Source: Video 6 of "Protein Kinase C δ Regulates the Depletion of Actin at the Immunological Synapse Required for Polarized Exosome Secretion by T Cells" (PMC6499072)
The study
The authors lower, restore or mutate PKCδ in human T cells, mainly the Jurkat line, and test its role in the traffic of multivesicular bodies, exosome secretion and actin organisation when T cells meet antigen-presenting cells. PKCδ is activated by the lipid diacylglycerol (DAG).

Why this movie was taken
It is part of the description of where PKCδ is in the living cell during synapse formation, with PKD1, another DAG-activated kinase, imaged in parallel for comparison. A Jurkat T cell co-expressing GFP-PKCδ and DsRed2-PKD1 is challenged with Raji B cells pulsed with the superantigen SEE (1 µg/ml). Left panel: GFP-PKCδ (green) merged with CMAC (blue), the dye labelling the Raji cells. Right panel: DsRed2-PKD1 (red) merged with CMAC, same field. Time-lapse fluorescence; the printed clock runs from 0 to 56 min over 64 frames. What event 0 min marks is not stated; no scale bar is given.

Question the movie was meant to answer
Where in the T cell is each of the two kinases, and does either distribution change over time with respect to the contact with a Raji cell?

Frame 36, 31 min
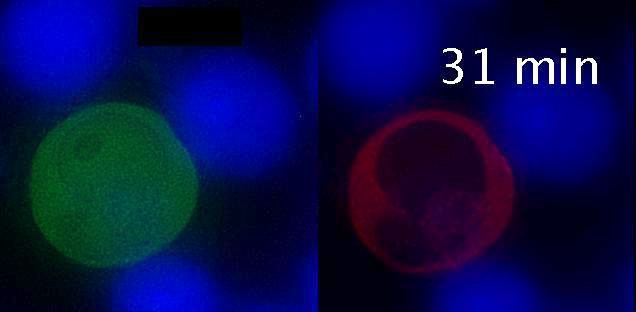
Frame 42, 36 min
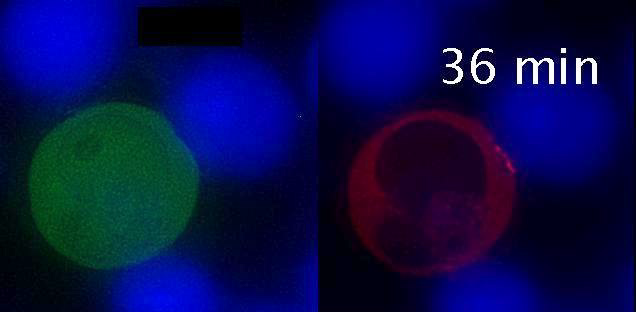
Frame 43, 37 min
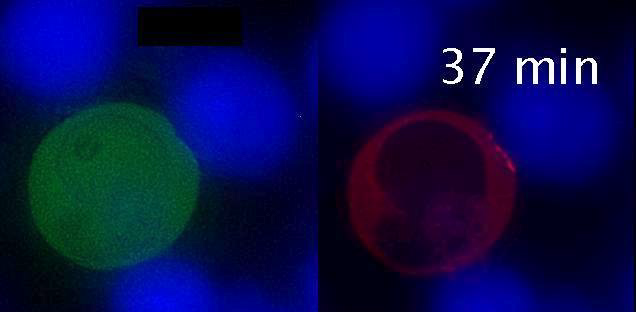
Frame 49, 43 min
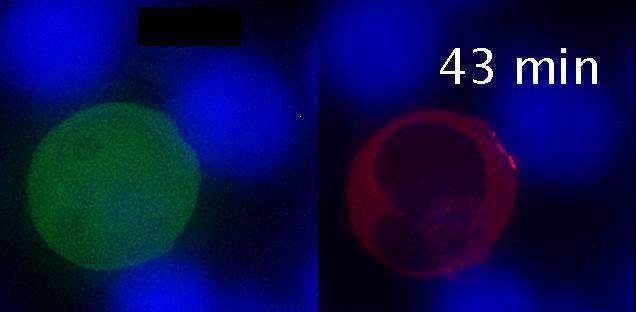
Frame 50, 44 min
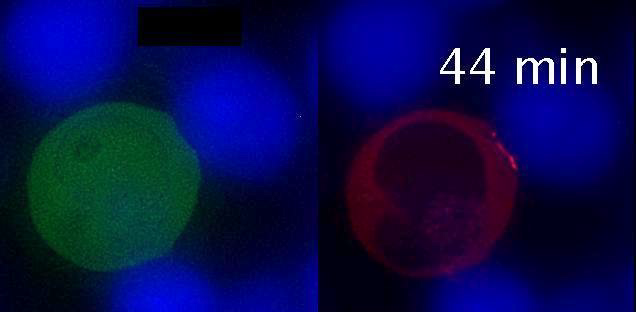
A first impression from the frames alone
PKD1 gathers late and stays at an old contact, while co-expressed PKCδ does not. Frames: the T cell touches this Raji cell from 0 min, but a PKD1 line appears only at about 31–32 min and persists to 56 min. GFP-PKCδ shows no matching line. Established knowledge: both kinases bind DAG through C1 domains, and receptor-driven DAG signalling normally starts within minutes of triggering. Inference: physical contact and productive signalling may be separated by a long delay here, or early DAG failed to hold PKD1. The two kinases must differ in affinity, accessibility or added targeting signals.

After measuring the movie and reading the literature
One kinase reaches the contact late, another never
In the single T cell filmed, already lying beside its target cell, the kinase PKD1 collects at the contact only after about half an hour while PKCδ shows no comparable gathering, as the paper's own caption says.

What could not be tested comes first. The film has no DAG, calcium or membrane signal, no untreated control and no C1 mutant; zero minutes is undefined; and only one cell carries both kinases. The cause of the delay therefore stays open.

What is seen, in 1 of 1 such cell and 1 of its 2 contacts: a Jurkat T cell lies flattened beside a Raji cell from the first frame, but PKD1 is no brighter there than on the free side in frames 29-35. At frames 36-38 (31-33 min) a spot forms, others join, and the line reaches 2.17 times adjacent cytoplasm by frame 49 and is present at the last frame. Control boxes on the rim away from it stay at background, and the cell bleaches as the line grows. GFP-PKCδ stays at about 1.03 times cytoplasm; an injected line at a quarter of PKD1's relative contrast would be seen, one at a tenth could be missed. In the first ten minutes the nucleus presses against the contact, so weak early recruitment cannot be excluded.

Two measurements went against me. I first read the T-cell edge as advancing 25 pixels before PKD1 arrived. With drift removed, T cell and Raji had moved together by 11-12 pixels and the local gain was only 1.4, so I withdraw that. What remains is thicker cytoplasm between nucleus and contact, which rotation or focus could give. And late onset does not repeat: in Video 7, the only other PKD1 cell, PKD1 is at the facing rim by 1.5 min of its clock and gone by 27 min. Lateness is 1 of 2 PKD1 cells, not a rule.

The best account is a synapse that begins to signal late, about 60%. The paper describes synapses as asynchronous and stochastic, and its Fig. 8A shows actin responses beginning 16-17 min into filming. Late tight contact, an earlier unseen DAG wave and rotation remain rivals. For the kinase contrast, the authors propose that synaptic DAG recruits PKD1 and PKCθ but not PKCδ; an independent paper lists PKCθ, ε and η, not δ, as accumulating. Tetrameric DsRed2 against monomeric GFP (established knowledge) and unmatched expression are untested contributors.

Novelty is low. The caption of this very video says PKD1 accumulated after 30 min and PKCδ did not. I add only an onset estimate, a detection limit for PKCδ and the failed drift test. Many conjugates filmed from first touch, with a DAG sensor, membrane dye and matched monomeric tags, would settle the cause.

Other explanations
1. Cells were only adjacent or overlapping in blurred wide-field at first; true tight contact came later. For: CMAC edge too blurred to decide. Against: T-cell edge already flattened at frame 1; pair drifts together and shows no closing step before onset. About 25%; it overlaps with the best account, as late contact would also make late signalling.
2. An earlier DAG wave preceded the film or was hidden in the thin ribbon; this is a second wave. Cannot be excluded; about 15%.
3. Rotation or focal change brings a pre-existing PKD1 patch into the plane. For: nucleus-to-contact cytoplasm thickens before onset, widefield deconvolution. Against: far rim stable, growth spot by spot. About 12%.
4. Membrane folding or thickness. Against: the co-expressed GFP-PKCδ, a volume control, stays 1.03 against 2.17. About 5%; no membrane dye.
5. Tag or expression: DsRed2 is a tetramer (established knowledge), giving avidity that GFP-PKCδ lacks. Untested; about 20% as contributor to the contrast, not to timing.
6. Codec or deconvolution making the line: under 5%; gradual, one site, not in control boxes.

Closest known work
PMC6499072 (source, opened): nearest; same cell, both statements. Left over: only numbers (onset within 1-2 min, PKCδ detection limit).
PMC3994095 (opened passages): names PKCθ, ε and η as the three of four novel PKCs that accumulate at the synapse, so not PKCδ; recruitment in about 90 s after photoactivation. Differs: primary mouse T cells, TIRF, no PKD1.
PMC5897431 (opened passages): same laboratory; contact onset and mature synapse are stochastic and asynchronous, and a contact may or may not mature. General statement covering the delay.
PMC6162341 (opened passages): DAG at CTL synapses within 2 min of contact; faster, other cell type.
PMC7352468, PMC5126041 (opened passages): reviews; DAG brings PKD to the synapse.

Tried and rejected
Interface advance before PKD1 arrival: rejected, drift of the pair explains it. Second PKD1 site at the lower contact: at background level. PKD1 entry into the nucleus after frame 59 (0.50 to 0.66-0.80): GFP nuclear outline and nucleolus vanish at the same time, so focus or shape; not claimed. Whole-outline rim/shell ratio: mask-dependent in red, dropped. Profiles at frames 2 and 10 in a check: reference window outside the cell, not used. CMAC edge gap: too blurred and stepped to time first touch. First script failed.

